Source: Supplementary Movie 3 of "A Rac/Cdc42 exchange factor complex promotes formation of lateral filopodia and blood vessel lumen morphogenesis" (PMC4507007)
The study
The authors grow human umbilical vein endothelial cells (HUVEC) on a confluent layer of human dermal fibroblasts, where over days they form vessel-like tubules. They deplete exchange factors and GTPases by RNA interference, including the Rac1 exchange factor DOCK4, and test what each does in tubule formation.

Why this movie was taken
It is the control for a matching movie of HUVEC depleted of DOCK4. The HUVEC here were infected with an empty lentivirus carrying only EGFP, so no gene is knocked down. Green is EGFP in the endothelial cells; it marks the cells and is not an activity sensor. The fibroblasts beneath are not labelled. Single panel, live time-lapse on an inverted microscope, beginning 4 days after seeding onto the fibroblasts. 36 frames, 1 frame per hour, 35 h in total; the printed clock runs from 00:00:00 to 35:00:00 (hours first). No scale bar is visible in the frames.

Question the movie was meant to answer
How do tubules made by control endothelial cells behave over about a day and a half, in their shape, thickness, connections and any protrusions?

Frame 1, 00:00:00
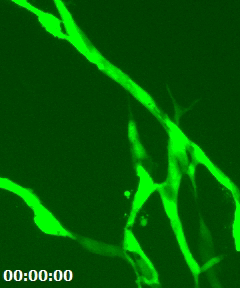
Four days after seeding, the endothelial cells have already joined into multicellular cords, and the network is still being built. They lie end to end along one long tubule, and abrupt steps in EGFP brightness along the cords probably mark where one cell meets the next, since infected cells express different amounts. The unlabelled fibroblasts beneath fill the apparently empty spaces. In similar cultures of HUVEC on dermal fibroblasts, tubules failed to form on fixed fibroblasts or without VEGF in the medium, so living fibroblasts and VEGF are both needed (PMC3795364).

Normally, endothelial cells extend filopodia and side branches, contact neighbours, form junctions and widen into tubules that can open a lumen. Rac1 drives the actin assembly behind much of this protrusion, and DOCK4 activates Rac1. With DOCK4 intact here, the movie sets the baseline for shape, thickness, connections and protrusions.

At present the long tubule forks at one end and gives rise to a thick branch midway. Near that branch point a dim cell sends out a forked, hair-thin process, and a neighbouring cord ends in a tapering, sprout-like tip. Below the branch point a dim spindle-shaped cell trails a thread back to it. A narrow bridge joins two cords, either a new contact or one being lost. Small gaps between cells at the branch point suggest incomplete merging. Cytoplasmic EGFP cannot show whether a lumen exists.

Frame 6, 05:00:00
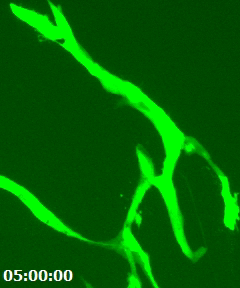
The control network is remodelling by strengthening some connections while drawing others back. The narrow bridge between the two central cords nearly doubles in width by three to four hours and holds as a thick junction, so it was a contact being consolidated rather than lost. The main tubule thickens by about half as it broadens into its central branch, and the gap at the branch point shrinks and closes by the last hour, probably as cells slide together and tighten their junctions.

The tubule also begins to protrude sideways: short spikes stand on its outer flank at three hours, and a dim flap spreads from its inner flank by five.

Other parts thin or retract. The forked process is nearly gone by two hours, and the sprout-like tip shortens and blunts without reaching a partner. The tubule's outer continuation narrows to a dim strand as bright cell material moves away from it, and the link to the neighbouring cord also thins. The dim spindle cell leaves the field by four hours, and the hair-thin thread behind it is probably its retraction fibre. One arm of the far fork ends in a free tip by five hours. Actomyosin tension, pulling slack cells toward stable junctions, could explain both the thickening and the thinning, but EGFP does not report force.

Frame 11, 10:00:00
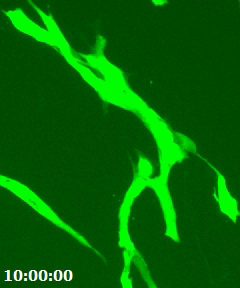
The control tubule now protrudes actively from its side while weak connections elsewhere fail. A stubby process appears on its outer flank by six hours, and by eight hours bright cell material fills its base and fine, filopodia-like extensions probe outward and back along the tubule. The extensions change hourly. By ten hours the cell body lies beside the tubule, pointing toward the fork with a slit between them, so this may be a cell migrating along its neighbours rather than a committed branch. Rac1-driven actin assembly probably powers the protrusion, though EGFP cannot show it.

The link to the neighbouring cord thins and parts between seven and nine hours; the cord's freed tip then extends in a new direction, so losing a partner did not stop it exploring. The outer continuation is stretched to a thread as its dim cell draws toward the tubule. The central branch's free end loses its hooked tip and shortens, yet the consolidated bridge persists, suggesting that established junctions withstand this remodelling better than thin contacts.

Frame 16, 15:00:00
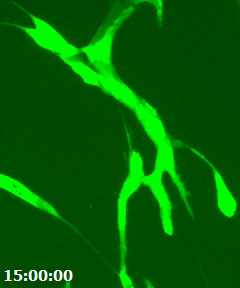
The control network rebuilds its fork, turning an exploratory protrusion into a longer branch. The flank process that I thought might be a migrating cell now behaves like a true branch: it stretches outward from eleven hours, its base still anchored in the tubule, and by fifteen hours its tip appears to meet a cell at the edge of view. Contact is likely, but overlap is possible. A thin strand from its base also joins the fork's outer arm by eleven to twelve hours. Meanwhile the fork's two original arms draw together into one, leaving a pair of tail-like processes, so the new branch takes the place of the second arm.

A second sprout emerges beside the branch point at thirteen hours, first as a dim flap, then as a ragged spike. Thin processes also bridge gaps. The blunt sprout on the central cord sends a filopodium-like thread to, or very near, the main tubule by fourteen to fifteen hours. The separate cord's tip reaches the central cord as a fine thread while its thick part draws back. The central cord's dim lower arm detaches and retracts. A cleft beside the consolidated bridge thins it almost to its starting width at eleven to thirteen hours, then closes, so that junction remodels without breaking. Actin-driven protrusion balanced by contraction probably underlies this exchange.

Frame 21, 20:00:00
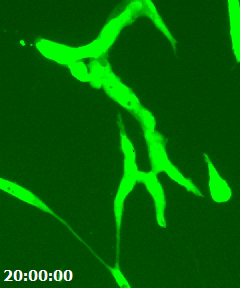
The control network again strengthens broad junctions and gives up thin ones. At the fork, the narrow contact between the outer arm and the branch that grew from the tubule's flank widens into one smooth, thick tubule, making that branch the fork's other arm, while the connection to the main tubule below becomes gapped and one cell there rounds up. The main tubule becomes lumpy and narrows by roughly a fifth. The outer arm pulls in its paired processes, leaving small fragments, probably torn from its retracting tip. The other arm's far end extends a pointed tip.

On the tubule's far side, the outer continuation finally fails. Its thread breaks near the tubule between eighteen and nineteen hours and shortens into the bright end cell, which is left isolated and teardrop-shaped. The second sprout thickens and swings toward this cell, comes close by eighteen hours, then shortens without a lasting contact.

The central cord's thread to the main tubule comes and goes: it is lost by nineteen hours, yet a tapered tip again points close to the tubule at twenty. The consolidated bridge regains its width. The separate cord's fine thread brightens slightly as the central cord's lower stretch thins to a faint strand, suggesting cell material is being redistributed.

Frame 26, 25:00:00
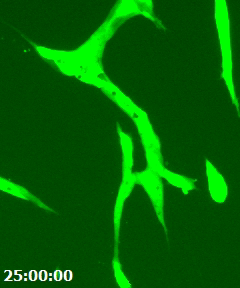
The control network completes its repair at the fork. The rounded cell flattens into its neighbours and the gaps close by about 22 hours, leaving a broad three-way junction, while the main tubule below loses its lumpy outline. Cells are probably spreading and tightening their junctions under shared tension. Small dark spots that exclude EGFP could be vacuoles or residual gaps between cells; they do not establish a lumen.

Thin contacts still fail. The separate cord's thread snaps between 21 and 22 hours and both ends recoil or withdraw, so the brightening I noted earlier did not stabilise it. The central cord's tip reaches, or nearly reaches, the main tubule again with a thread from 21 to 24 hours, then lets go by 25. The second sprout touches, or nearly touches, the teardrop cell at 22 hours, then pulls back within an hour.

Protrusion continues along the flanks and at free ends: fine, short-lived filopodia stand out from the main tubule and the second sprout at 21 hours, the fork's outer arm sends out a long fine process, the central branch's blunt end sharpens, and the cell at the far edge swaps a transient side process for elongation along its axis. The consolidated bridge persists.

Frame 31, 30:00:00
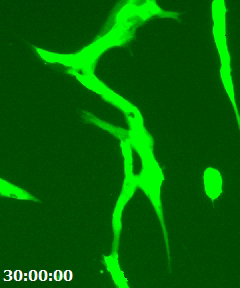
The control network takes back one sprout while sending out another that nearly closes a loop. The second sprout, which never gained a lasting partner, broadens into a wedge and is absorbed into the main tubule's wall by 30 hours, thickening it there. Its cell probably retracts its front and spreads along its neighbours.

From 27 hours, a dim process spans the gap from the main tubule to the central cord's tip and extends beyond it with a splayed, lamellipodium-like end. With the consolidated bridge below, it encloses a small mesh, although overlap could mimic a junction. The central cord's lower stretch, which had thinned to a faint strand, starts to refill, so a thin link need not be lost.

The fork repair I called complete was temporary: a cleft opens at 28 hours and persists as a small hole, though the tubule stays continuous. The fork's other arm ruffles and exchanges one fine process for another, while the central branch draws out a longer tip. The isolated teardrop cell loses its point and rounds up, possibly from weakened adhesion, but it still puts out short processes on its far side; division is not seen.

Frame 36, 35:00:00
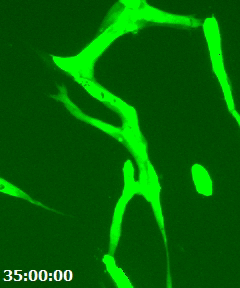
The control network opens the small mesh but extends a new link elsewhere. The central cord's tip parts from the main tubule between 32 and 33 hours and shortens to a blunt stub, so the contact that closed the loop was weak, or only overlap. The dim process stays rooted in the main tubule and lengthens by about half into a sprout with a splayed, forked tip, probably driven by actin assembly.

The fork's other arm, the one that grew from the tubule's flank, fans out at 33 hours, then narrows into a firm process that reaches, or nearly reaches, the far-edge cell by 35 hours. That cell has drawn its end into view, so both moved. Whether a junction forms is unknown.

The fork's junction to the main tubule narrows at 31 hours, then widens again, with dark spots below it that could be vacuoles. The central branch and the separate cord lengthen their tips, while the isolated cell loses its tail. The central cord's lower stretch stays thick after its recovery, and the consolidated bridge endures: control cells keep protruding, and most thin contacts fail, though one thinned link has refilled.

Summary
Control endothelial cells build the network by extending processes, probably actin-driven, testing contacts and keeping some, probably while contractile tension pulls slack cells together. The narrow bridge between the two central cords nearly doubled in width by 3 to 4 h, thinned again beside a cleft at 11 to 13 h, recovered and lasted to 35 h. The thin link to the neighbouring cord parted between 7 and 9 h.

A side process appeared on the main tubule's outer flank by 6 h and stretched outward from 11 h. It joined the fork's outer arm as the two original arms drew into one, and by 20 h it had become the fork's other arm. The thread that broke at 18–19 h was a separate structure, the stretched outer continuation, and its end cell was left isolated.

The second sprout emerged at 13 h and was absorbed by 30 h. A dim process, seen from 27 h, persisted as a forked sprout, although its apparent loop opened at 32–33 h. At 35 h the flank-derived arm of the fork reached, or nearly reached, the far-edge cell.

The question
Control tubules remain connected, multicellular cords that keep changing shape and protrude from their flanks as well as their tips. Flank activity runs from spikes at 3 h through filopodia at 21 h to the new sprout at 35 h; one flank process became a lasting branch and another was absorbed. In the matching movie of DOCK4-depleted cells, the tubules mainly elongate from their tips and show far less flank activity.

The main tubule thickens by about half in the first 5 h, then slims between 15 and 25 h to nearer its starting width. It is lumpy at 20 h, smooth by 25 h and still continuous at 35 h. Thin contacts often fail, including the outer continuation and the separate cord's thread, but not always: the central cord's lower stretch thinned to a faint strand by about 17–20 h and thickened again by 30–35 h.

The movie answers the question clearly for behaviour but only partly for thickness, because it has one field, no scale bar and saturated EGFP. It cannot show lumens or, alone, what DOCK4 contributes.

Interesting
First, a contact's early width does not seem to settle its fate. The bridge and the outer continuation began at similar widths, yet one broadened and lasted while the other was drawn into a thread and broke. Movement of cells toward or away from a contact may decide; in developing vessels, regression works by directed cell migration, like anastomosis in reverse (PMC4401640). Confidence is moderate, from few events. Labelling nuclei and VE-cadherin and scoring many contacts for width, cell movement and lifetime would test this.

Second, spots excluding EGFP are present in the main tubule by 18–20 h, gather near the fork's junction by 22 h and persist below it at 35 h. They could be vacuoles, which accompany early lumen formation in other endothelial cultures (PMC7307772), other organelles or gaps between cells. Confidence is low. Fluorescent dextran uptake, membrane and junction markers, and confocal stacks would distinguish these.

Third, the teardrop cell, after losing its connection at 18–19 h, lost its point and became compact by 29 h, though it still put out short processes. Neighbours might sustain elongation through junctions or tension, or the cell may be poorly attached. Confidence in the shape change is high, but in its cause low. Laser-cutting single cells free while following a viability or caspase reporter and matrix adhesions would test it.

